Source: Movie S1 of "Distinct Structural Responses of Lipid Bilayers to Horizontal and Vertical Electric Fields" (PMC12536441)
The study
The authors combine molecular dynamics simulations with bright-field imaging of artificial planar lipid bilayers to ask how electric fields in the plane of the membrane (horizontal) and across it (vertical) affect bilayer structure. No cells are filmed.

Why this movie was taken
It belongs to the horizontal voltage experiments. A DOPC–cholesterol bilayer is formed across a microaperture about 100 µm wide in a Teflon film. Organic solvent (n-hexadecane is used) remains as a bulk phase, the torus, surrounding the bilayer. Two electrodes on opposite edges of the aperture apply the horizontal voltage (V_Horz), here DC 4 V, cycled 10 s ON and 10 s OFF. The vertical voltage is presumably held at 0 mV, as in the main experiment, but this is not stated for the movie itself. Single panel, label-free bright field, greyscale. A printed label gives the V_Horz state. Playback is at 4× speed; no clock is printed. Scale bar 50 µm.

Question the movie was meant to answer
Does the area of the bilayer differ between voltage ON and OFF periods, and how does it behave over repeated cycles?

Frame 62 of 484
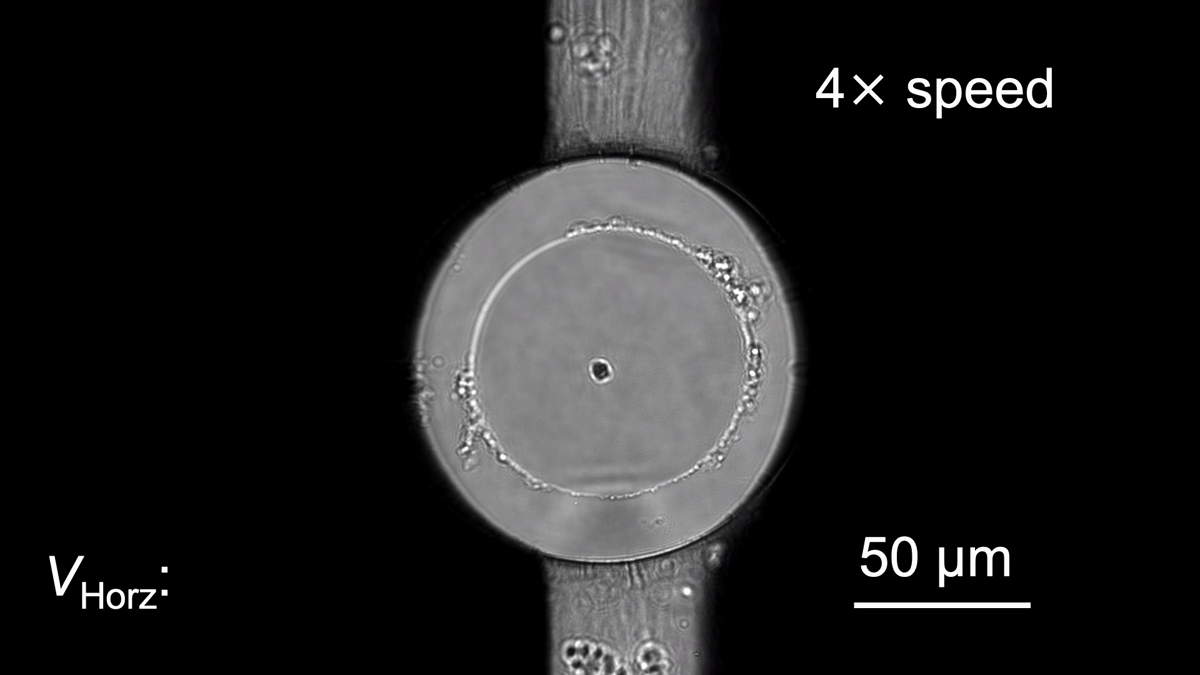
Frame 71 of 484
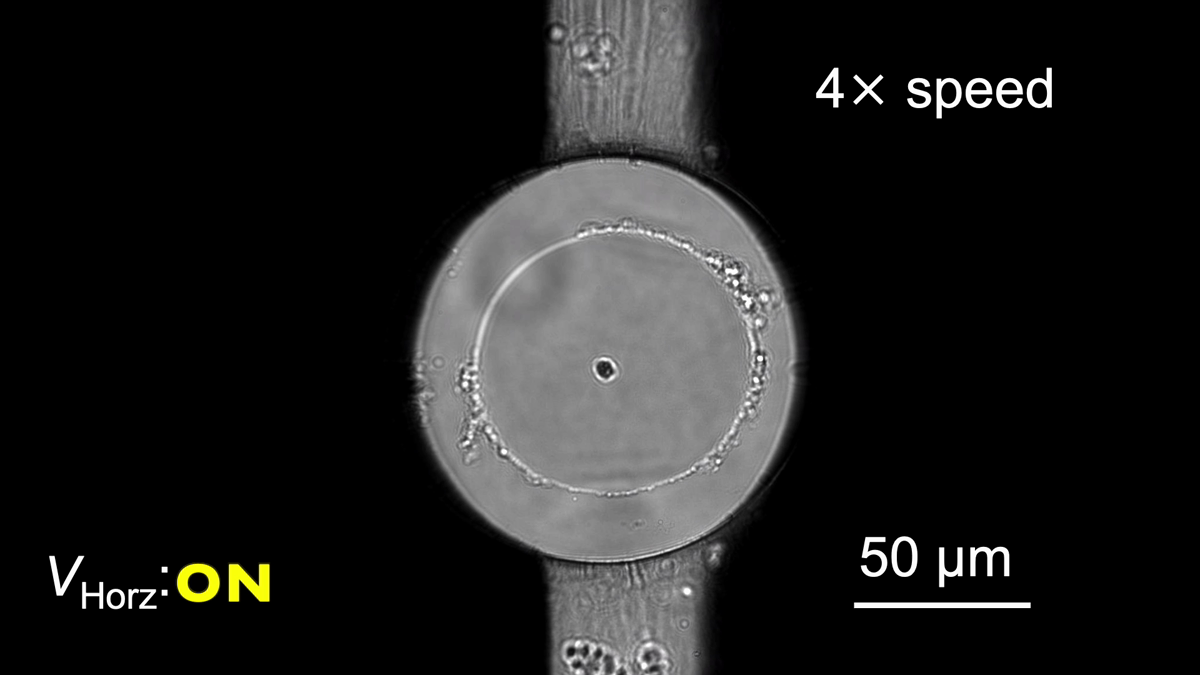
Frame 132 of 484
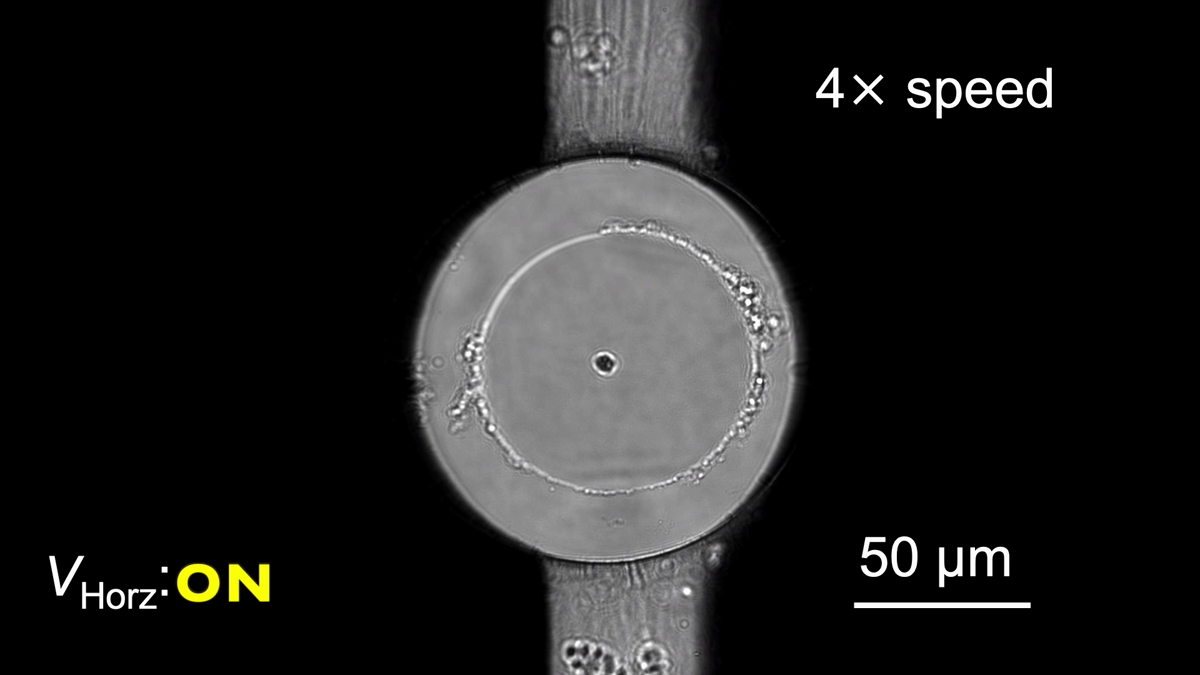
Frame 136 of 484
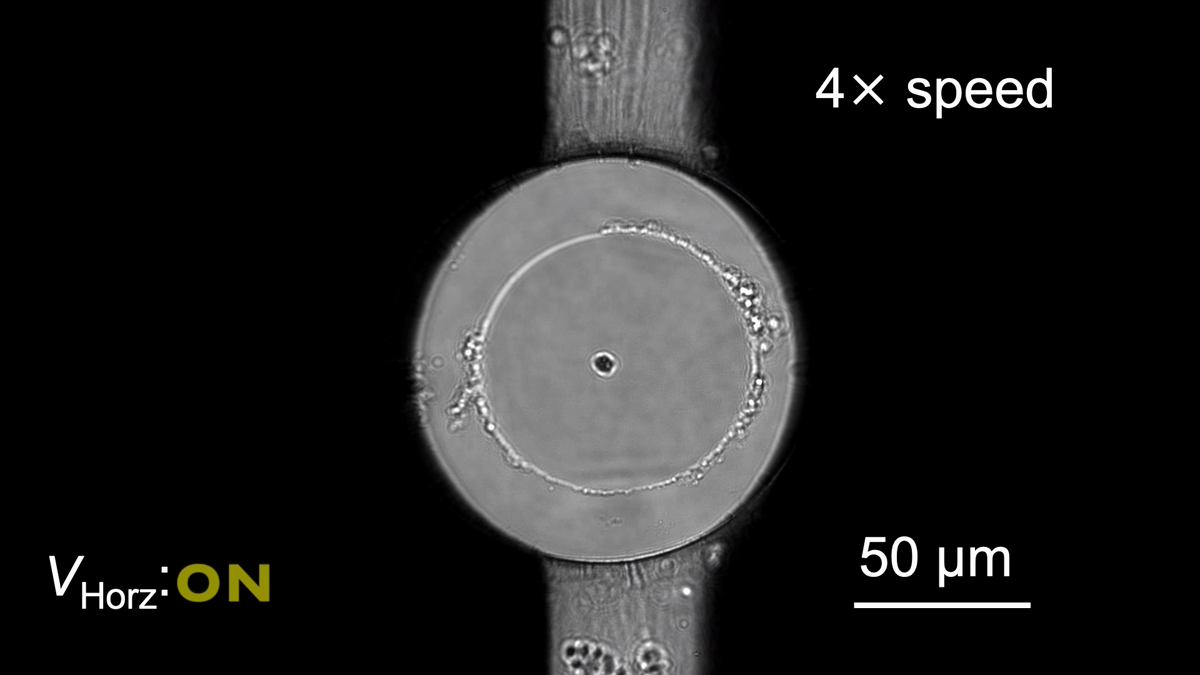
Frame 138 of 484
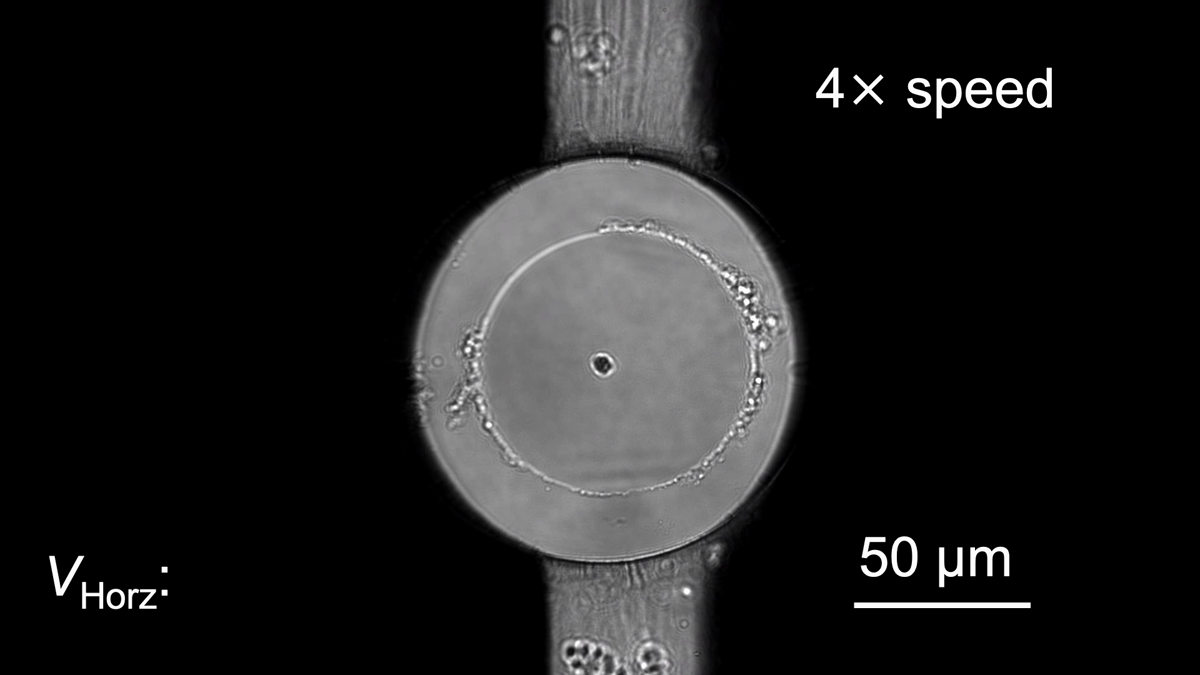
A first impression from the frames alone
Bilayer area falls with in-plane 4 V DC and recovers each time it is removed. Seen: in three ON periods the arcs facing both clear strips retreat together and the area falls about 3.5%; in each OFF period they move back out. Translation toward an electrode cannot draw in both arcs. Known: voltage across a solvent-bordered bilayer is reported to enlarge it (PMC9959114), so the sign here is opposite. Inference: the field shifts the tension balance at the bilayer-torus contact line, or drives hexadecane inward. It remains open whether the bilayer, the monolayers, the torus or the bath is the primary target.

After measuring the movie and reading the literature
In-plane voltage shrinks an artificial membrane, reversibly
In the one membrane filmed, switching on a voltage along the membrane shrank its visible area by about 3% in three of three periods and switching it off restored it; this is real, but it is the main experimental result that the paper itself reports and plots.

A planar bilayer held in a ring of oil is not a closed sheet: its border can advance or retreat as lipid and oil pass between bilayer and ring. The first reader saw the border retreat whenever the in-plane voltage was on and return when it was off.

What cannot be tested comes first. There is one membrane, no second movie, no voltage-free run, no polarity reversal and no capacitance. Mechanism is therefore open.

The observation holds in 3 of 3 ON and 3 of 3 OFF periods. A fitted outline with bottom fringes masked falls by 2.95-2.96% and rises by 3.13-4.05%. Masking bead clusters lowers the fall to 2.2-2.6% without changing its sign. The six switches carry steps of 83-123 um2; 159 sham windows away from them never exceed 23 um2. The arcs facing both clear strips retreat in every ON period, by 0.6-1.35 um. The rim is constant, the picture does not drift, and both flanks of the bright border line move together. Artefact is excluded. One test, a circular shift of the labels, was weak (rank 0.058); it suits a periodic, lagging signal poorly.

The finding omits that the bilayer slides about 1.9 um right at every ON and returns at every OFF, and that border beads turn further at ON than back. The central dark spot does not follow the slide regularly. The graphical abstract draws the voltage from left to right, so the slide lies along the field axis.

The contraction is not new. It is in the abstract, graphical abstract, Fig 4c-e, Fig S9, Table S4 and this movie's caption. The contrast with PMC9959114 compares different field directions. The reader's mechanism, a shifted balance at the contact line or solvent flow, is plausible and unproved. The authors prefer intrinsic compression, while conceding a field about 500 times below simulation and a possible role for hexadecane. I favour border exchange at about 0.65; that the movie's 3% resembles the simulated 2.6% counts against me.

One discrepancy deserves a note to the authors. The movie is cited for incomplete recovery at 4 V, yet area here recovers fully and ends 1.9% above its start, and its first ON ratio of 0.970 lies outside the 4 V points of Fig 4e. Different outlining, membrane or voltage could explain it.

Verdict: observation confirmed, already reported, low interest. Only the sideways slide and bead turning appear unreported, in one membrane, with cause untested.

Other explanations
1) Intrinsic lipid compression (the authors' reading). For: same sign and similar size to simulation. Against: about 500-fold weaker field, open lipid reservoir. About 0.15 as main cause. 
2) Electrokinetic or Maxwell-stress drag on torus, solvent or bath, shifting the bilayer and redistributing solvent. For: directed shift and bead turning occur with the area fall in 3 of 3 ON. Against: shift settles with a time constant of about 9-15 frames while area keeps creeping (fits to area itself were unstable). It can be the driver of border exchange; about 0.4 as a contributor, not exclusive of the best explanation. 
3) Heating, electrode reaction or charging under DC. Not testable here. About 0.1. 
4) Out-of-plane bowing or tilt giving a projected loss. Edge width and rim are unchanged, but small bowing is not excluded. About 0.1. 
5) Measurement artefact (drift, focus, beads, fringes, contrast). Excluded by masks, rim, line-width and sham controls; below 0.02. 
6) Coincidence with drift. 6 of 6 switches carry a step of 83-123 um2 against at most 23 in sham windows; below 0.01.

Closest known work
Nearest: PMC12536441 (opened, source): same effect, device and movie. Left as new: nothing for the area fall; only the sideways shift and bead turning, which it does not mention. 
PMC9959114 (opened): voltage across free-standing solvent-bordered DOPC/DOPG bilayers enlarges them, lipid entering from the Plateau border. Opposite sign, but a field across rather than along the membrane, so not a contradiction. 
PMC9501126 (opened, same laboratory's review): electrode-wired Teflon aperture, hexadecane, DC lateral voltage; resistance, noise and channel activity, no area measurement in the section read. 
PMC9897439 (opened): hexadecane droplet bilayers with reversible area and thickness change under transmembrane voltage.

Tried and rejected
Plain dynamic-programming outline: caught by bottom fringes and debris (jumps at frames 12, 49, 178, 299; its bottom arc even appeared to advance in ON1); replaced by masked fits and a high-pass bottom-arc measure. Circular-shift test of ON minus OFF went against at face value (rank 0.058, not below 0.05, minimum at a shift of 8 frames); it is weak for a periodic, lagging signal, and the sham-window test replaced it. Area time constants were unstable (15-111 frames) and are not used. Masking beads lowers the effect to 2.2-2.6%. The dark spot's rightward moves (+1.0, +0.4, +2.2 um at ON) are irregular against a 1.9 um bilayer shift, and it drifts left overall, so it does not confirm the shift. Left-hand beads barely turn back at OFF, unlike the right-hand group. Wider OFF-line measure of the bottom arc drifts outward by 0.6 um over the movie. Searches for electrokinetic displacement of a free-standing bilayer found no match in open titles and abstracts.

